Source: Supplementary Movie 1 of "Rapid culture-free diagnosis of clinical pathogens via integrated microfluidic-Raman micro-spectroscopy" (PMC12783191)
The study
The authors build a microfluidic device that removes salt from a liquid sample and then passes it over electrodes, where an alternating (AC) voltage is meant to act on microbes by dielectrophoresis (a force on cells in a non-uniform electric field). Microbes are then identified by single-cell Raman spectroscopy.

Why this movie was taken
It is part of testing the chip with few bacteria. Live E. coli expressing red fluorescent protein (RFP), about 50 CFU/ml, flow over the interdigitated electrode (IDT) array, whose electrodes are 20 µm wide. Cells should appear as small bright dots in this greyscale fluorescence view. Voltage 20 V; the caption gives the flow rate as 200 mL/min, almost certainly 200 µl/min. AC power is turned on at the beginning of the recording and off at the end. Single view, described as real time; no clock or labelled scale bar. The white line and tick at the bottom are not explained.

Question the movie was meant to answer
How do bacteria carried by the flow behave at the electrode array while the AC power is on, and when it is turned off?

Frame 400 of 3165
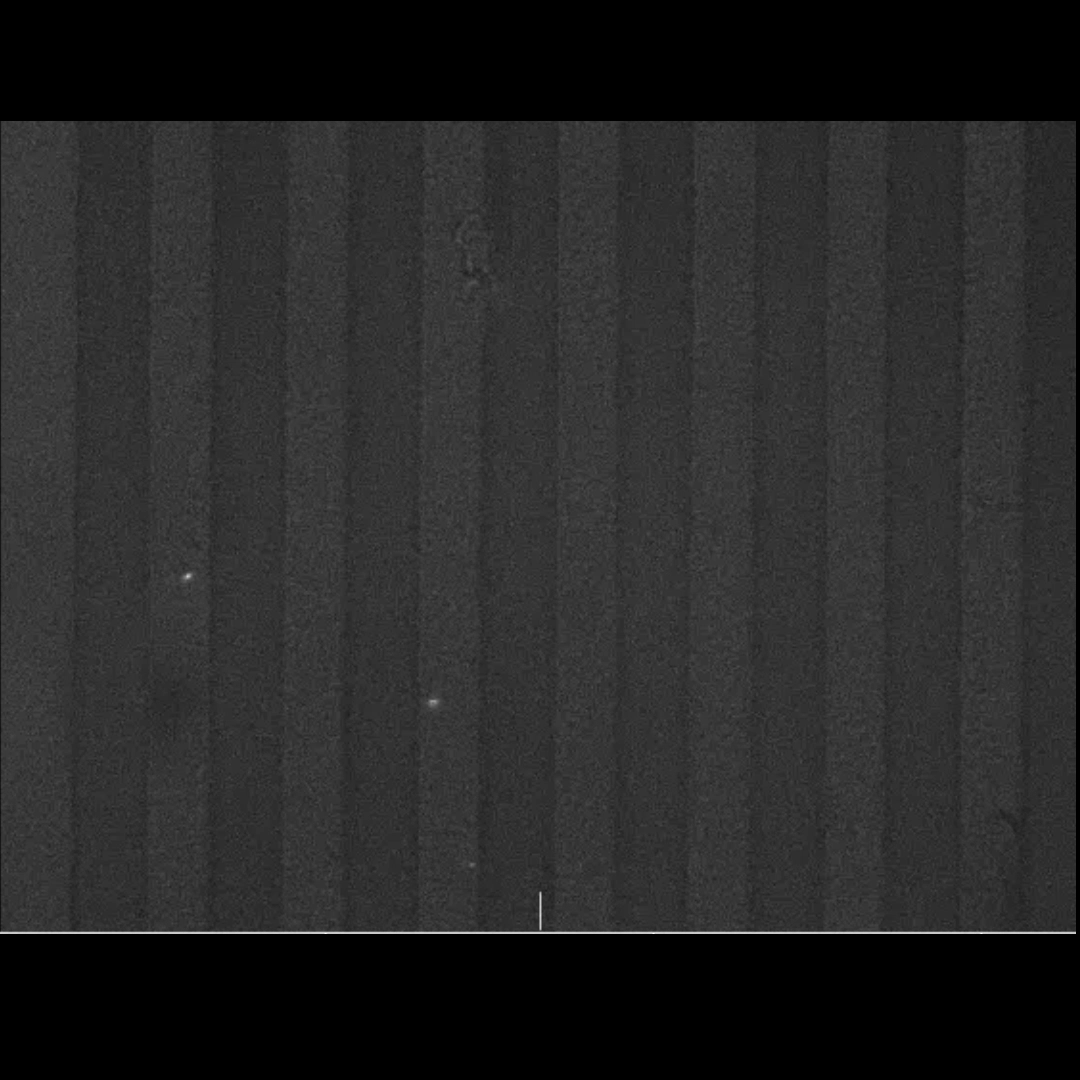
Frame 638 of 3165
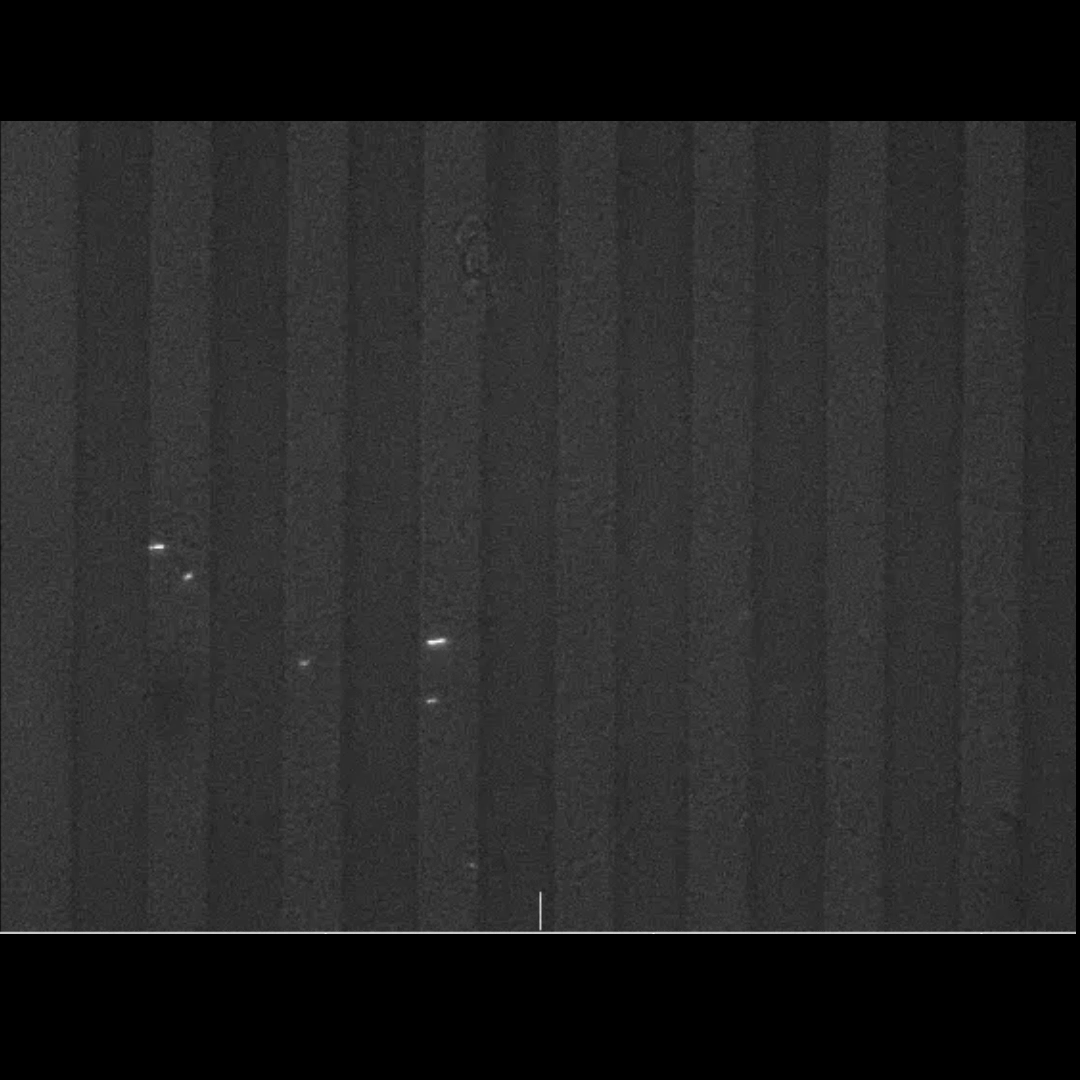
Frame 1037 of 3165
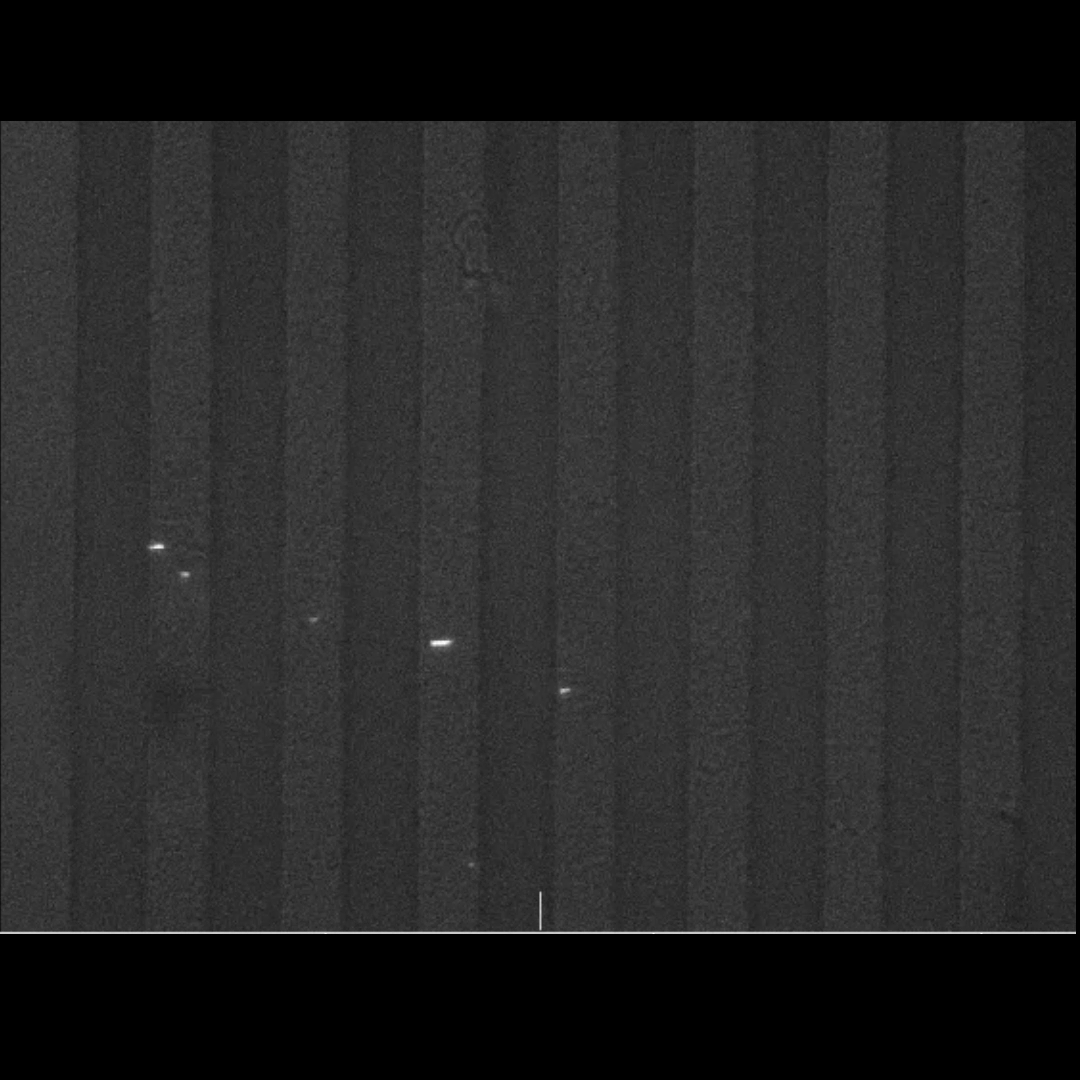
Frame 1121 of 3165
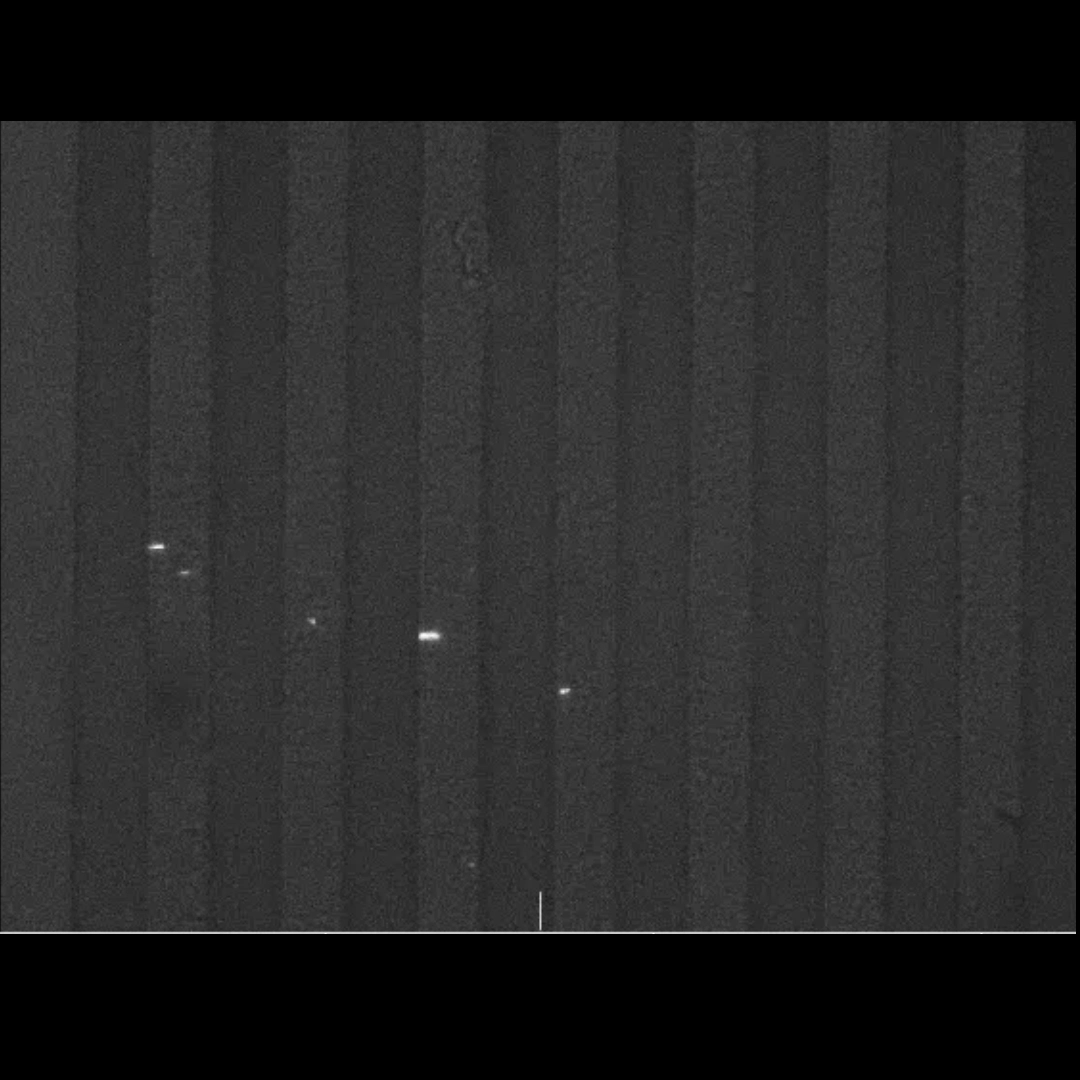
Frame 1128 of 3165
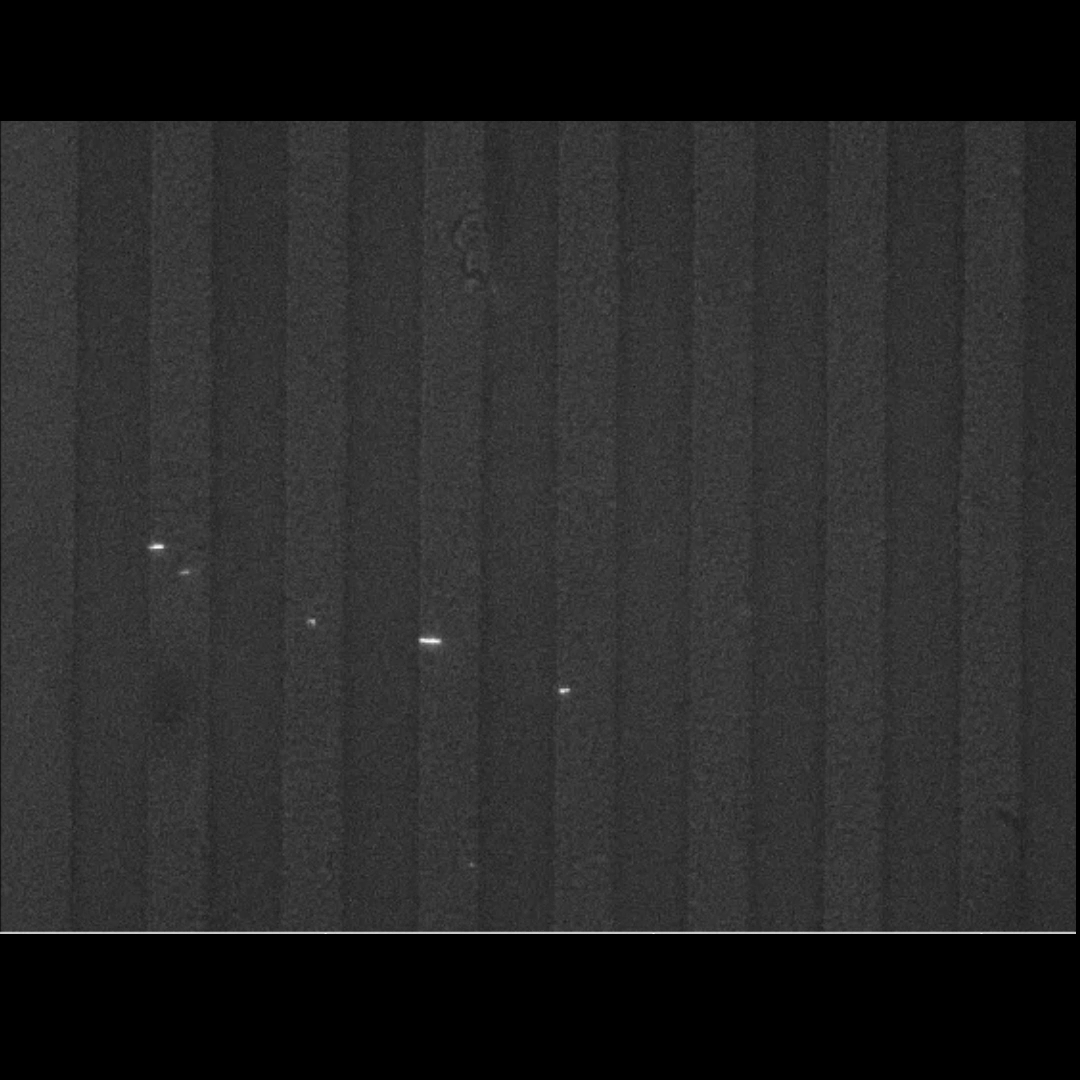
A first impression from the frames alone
E. coli arrive in a narrow lane; the upper two fifths of every electrode stay empty. Frames: in every contact-sheet frame, the upper roughly 40% of the view holds no cell on any stripe. At frame 3088 all but about three of roughly 25 cells lie in a band about a quarter of the view height. Cells that stopped thousands of frames apart, on different stripes, share the band, so mutual attraction alone does not explain it. Inference: if landing were uniform along the stripes, about 25 independent captures would almost never all miss that region. Candidate causes are a laminar sample stream left by the upstream desalting stage, a channel wall or slow zone, lateral focusing of cells, or a salt gradient across the channel that leaves positive dielectrophoresis strong only in part of it. The notes never mention this. A lane this narrow would also mean most of the electrode length does no capturing.

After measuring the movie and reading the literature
Chip steers bacteria into a central capture band
Bacteria caught on the electrodes of this recording do collect in a limited band and leave the upper part bare, most likely because V-shaped electrodes upstream steer them to the middle, which the paper says they are designed to do.

No movie here was taken with the upstream chevron electrodes switched off, so the cause below is the paper's stated design plus geometry, not something tested in these recordings.

The observation is real. In Movie 1, 0 of 4824 spot detections fall in the upper 39% of the view. Captured cells shift, clump and hop, so the fair count is smaller: 13 landings isolated from any recently seen cell, 0 of them in the upper 39%, with KS p=0.002. Lighting is nearly flat, and added spots about as bright as the dimmer real cells were found 30 of 30 times in the bare region; much dimmer ones were missed. At frame 3097 the 19 spots have a 5-95% width of 77 µm.

The repeat is good but not uniform. After thinning clumps, landing is clearly uneven in 3 of 5 other movies (E. coli, K. oxytoca, E. faecalis) and only weakly so in 2 (S. capitis p=0.03, C. albicans p=0.056, both weaker at the strictest threshold). Pooled, 3 of 179 landings lie in the top fifth and 7 of 179 in the bottom fifth, where about 36 each would be expected. An earlier, looser count in this report overstated Movies 8 and 9, because many of its faint points were still there after release.

The likely cause is ordinary. The sample first crosses a 20 mm chevron array that the paper says directs pathogens to the centre of the bottom channel. Fig. 4a shows it ending on the mid-line just before the capture array, and Fig. S5b shows E. coli in a band opposite its tip with bare electrodes either side. The first reader listed lateral focusing among four candidates; that one fits best. A side-stream from desalting is unlikely because a membrane separates the streams, and no wall is seen.

Some measurements do not fit neatly. Movie 1's band is narrower than in the other movies and in Figs. 4d and S5b, and Fig. 4b has a cell far from its cluster. Where Movie 1's field sits across the channel is inferred.

The nearest outside paper opened, PMC6853802, has the missing control: with chevron electrodes powered, neural stem cells move to a central stream, and unpowered they do not. A two-lane structure is clear in 1 of 6 movies and is not established. What is new is only a width and a set of counts. Bare electrode length is the intended result of focusing.

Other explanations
None of these was tested by switching it off; percentages are judgement.
(1) Laminar sample stream left by desalting: about 4%. The two dialysis streams are separated by a membrane and only the sample stream enters the DEP chip, so no side-by-side sheath is expected.
(2) Salt gradient with strong pDEP in only part of the width: about 2%. No conductivity map exists. The non-E. coli cells were resuspended in DI water, yet the band is clear in 2 of the 4 such movies and weak in 2.
(3) Channel wall or slow zone: about 2%. The view is 236 µm of a channel given as 1 mm (text) or 2 mm (Fig. S5), with no wall visible.
(4) Illumination, focus or missed cells: about 1%; flat background and 30 of 30 recovery at amplitude 40, but 0 of 30 at 20.
(5) Cell-cell attraction alone: adds to clumps but does not explain the 13 isolated landings.
(6) Chance: about 1e-3 for Movie 1, before allowing for choosing the region afterwards.

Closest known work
PMC12783191 (source; opened, passages and figures): same device; focusing is the stated purpose and Fig. S5b pictures the band. Differs only in giving no measured width.
PMC6853802 (opened, passages): nearest outside paper. Chevron electrodes bring mouse neural stem cells in pDEP to the channel centre, with a centre peak with power on, while with power off cells stay at the edges. Differs: stem cells, sorting rather than trapping, 3.5 µl/min; it has the power-off control missing here.
PMC6190341 (opened, passages): model of focusing cells into streams by DEP and drag; no chevron passage seen.
PMC7366698, PMC7911595 (search listing only): tilted electrodes; bacteria lined up by DEP.
Left as new: only the width and landing counts for these movies.

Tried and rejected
Missed cells in the bare region: rejected for spots about as bright as those seen elsewhere, not for much dimmer ones. Uneven lighting, drift, repeated frames: rejected. Clumping alone: rejected for Movie 1 with 13 isolated landings. My first claim of strong non-uniformity in 5 of 5 movies: narrowed, because the low threshold also fires after release (3, 26, 12, 53 and 16 points in Movies 2, 3, 6, 8, 9) and Movies 8 and 9 lose significance at stricter thresholds. The 38 long tracks were not used as a cell count, as broken tracks are re-counted. Two-lane pattern: clear in 1 of 6 movies.

